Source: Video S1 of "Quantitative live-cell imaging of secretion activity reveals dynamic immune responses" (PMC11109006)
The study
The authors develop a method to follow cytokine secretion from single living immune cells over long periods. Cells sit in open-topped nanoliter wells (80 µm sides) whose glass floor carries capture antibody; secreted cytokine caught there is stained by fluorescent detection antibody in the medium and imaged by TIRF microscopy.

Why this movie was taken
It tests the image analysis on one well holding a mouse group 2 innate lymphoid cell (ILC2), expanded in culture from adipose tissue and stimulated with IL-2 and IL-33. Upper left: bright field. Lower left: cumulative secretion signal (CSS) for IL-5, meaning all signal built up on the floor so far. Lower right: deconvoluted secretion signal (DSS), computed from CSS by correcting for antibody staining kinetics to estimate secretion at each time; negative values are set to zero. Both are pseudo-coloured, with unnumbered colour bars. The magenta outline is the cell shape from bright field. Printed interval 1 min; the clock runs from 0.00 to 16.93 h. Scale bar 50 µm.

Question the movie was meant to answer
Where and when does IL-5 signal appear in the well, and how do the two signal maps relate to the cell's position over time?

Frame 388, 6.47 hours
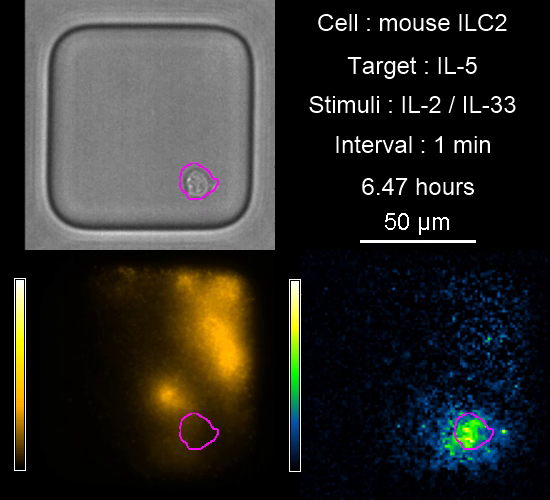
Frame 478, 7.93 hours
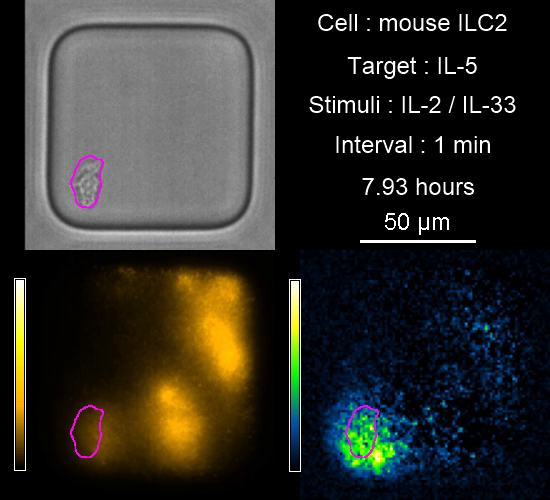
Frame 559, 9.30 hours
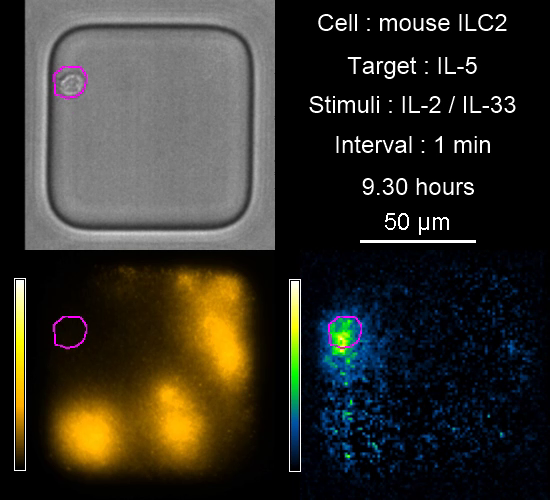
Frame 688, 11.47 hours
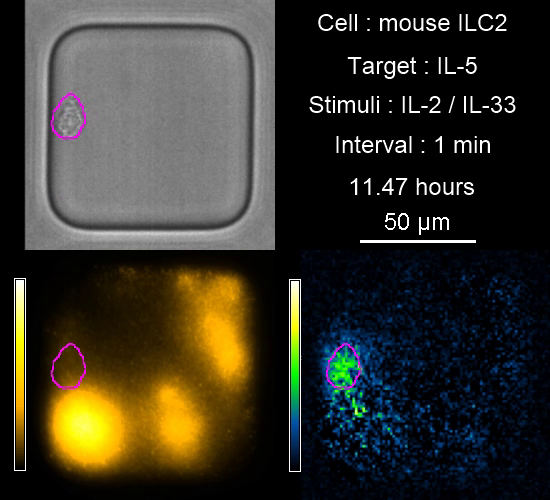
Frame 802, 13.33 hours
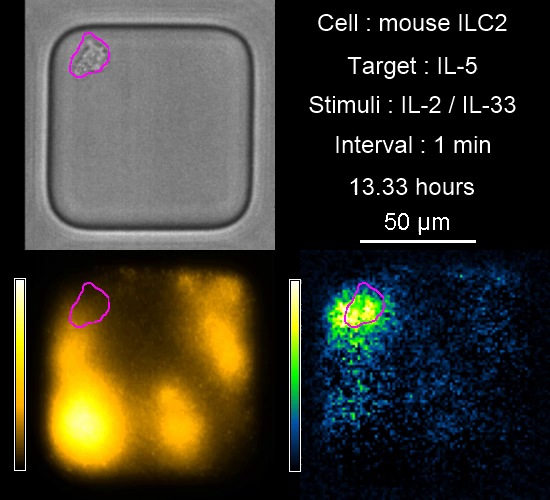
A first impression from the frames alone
Slow rise, hours-long plateau and decline of output in one cell. Seen: DSS around the cell rises from about 6.1 h while the cell is local, stays high with short dips to about 15 h, then declines; floor CSS gain follows the same trend. Established: IL-33 and IL-2 signalling drives Il5 transcription, so output can build with a delay. Inference: the cell seems to change secretory state rather than respond once and fade. Growth of ER-Golgi capacity, autocrine or paracrine feedback within the well, and later loss of signalling are all possible. The start of stimulation relative to clock zero is not given here.

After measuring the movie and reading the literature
One immune cell's IL-5 output rises, holds, falls
In the one mouse immune cell filmed, the rate at which released IL-5 was caught on the floor roughly doubled at about 6 to 7 hours, stayed up until about 15 hours and then dropped by about a third, although part of that drop may come from the floor filling up under the cell.

ILC2s answer IL-33 plus IL-2 by releasing IL-5. The first reader saw one cell's output rise from about 6.1 h, hold until about 15 h and fall, and suggested a change of secretory state.

No second one-minute trace, fresh-floor control or stimulus record exists here, so this is one cell with one rise and one fall, and the cause is untested.

The pattern itself is in the pixels. I inverted the colour bars and measured DSS near the cell above the far field. Hourly medians are 29-90 before 6 h, 150-202 to 15 h and 113-117 after. Three levels fitted to 313 matched frames give 81, 186 and 127, with changes at 6.3 and 15.0 h. The floor's cumulative signal and my unclipped deconvolution follow broadly the same outline.

The cell spends much of the early period at walls, and near 4 h it lifts out of focus while DSS almost vanishes. With wall distance and focus matched, the rise remains: 77-85, then 190-208, then 131-136. It also holds on little-used floor. Old deposits flatten and bright field is steady, so drift is excluded. Against a clean step, 7 of 76 early frames exceed 120 and two early peaks are bright. Plateau dips come near walls.

The decline is less secure, because the late cell sits on floor already rich in signal. At equal distance from the cell and equal prior signal, late gain is below plateau gain in 14 of 18 bins, median ratio 0.76. The other 4 bins, all heavily filled, show no fall, and filled pixels gain less even during the plateau. I favour a partial real fall plus some capture loss.

The cell has localised signal from the first frame, so a delayed first response does not describe it. Transcription, secretory capacity, feedback and random fluctuation cannot be told apart. In the array movie, 31% of 54 measurable wells accelerate after onset, 59% slow down and 9% rise then fall. The profile is thus not typical, as far as crude hourly data show.

Fig. 1C-E of the source plots this well's trend without discussing it in the passages I read. The paper reports continuous secretion under IL-2/IL-33 and cycles of around 20 h in human ILC2. Rate changes within single hybridoma cells are known (PMC10365996). The observation is sound for this cell, the mechanism is open, and the data are already in print.

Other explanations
1. Wall contact or lift-off early. For: DSS 18 while out of focus at 3.8-4.6 h; plateau DSS correlates with wall distance (rho 0.67). Against: the step survives matching. Explains the deepest lows and dips; about 10% as whole cause of the rise.
2. Illumination, focus or display drift. Against: old sites flat, bright field steady, no CSS saturation and negligible DSS saturation; LED-TIRF stability over 4 h shown in Fig. S1. Under 3%.
3. Capture-site filling as main cause of the decline. For: lower gain on filled pixels, and no late fall in 4 of 18 bins; the authors worry about capture capacity in later multi-cell wells. Against: 14 of 18 bins fall; microinjected IL-5 gave signals up to about 2,700 (Fig. S6). About 35%.
4. Deconvolution or clipping error. For: residual DSS at old sites grows with time. Against: unclipped deconvolution agrees. About 5%.
5. Undirected fluctuation rather than a programmed change of state. Not excluded with one up and one down step; about 40% as the description of the cause.

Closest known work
Nearest: PMC11109006 (source, opened): the same well, with the trend plotted in Fig. 1C-E. Left as new: only the explicit timing, matched fold changes and artefact checks.
PMC10482971 (opened, passages): same group, single mouse ILC2 with IL-33, IL-13 traces after latencies of several hours; transient IL-4 secretion in human ILC2. Differs: IL-13 onset, no IL-5 plateau and fall.
PMC10365996 (opened, passages): single hybridoma cells, cumulative IgG curves over 12 h that are linear, plateauing or rising again. Same: rate changes within one cell. Differs: cell and protein.
PMC11254380 (opened, passages): PBMC secretion rates in 4 h windows at different stimulation times. Differs: not one cell for 17 h.
PMC7044202 (opened, passages): IL-33 raises IL-5 mRNA in cultured ILC2 at 6 h, in bulk.

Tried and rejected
Drift, by flat old deposits and bright field: rejected. Clipping in the DSS formula, by unclipped deconvolution: rejected as main cause. Wall contact as whole cause of the rise: rejected, though it deepens the lows. Capture filling as whole cause of the decline, by ring-and-CSS matching: weakened, not excluded, with 4 of 18 bins against. A simple delayed first response: set aside, as the cell secretes from the start. My first traces included part of the colour bar (constant offset), masked in a check. In mmc3 bright wells saturate, so only 54 unsaturated wells are used.

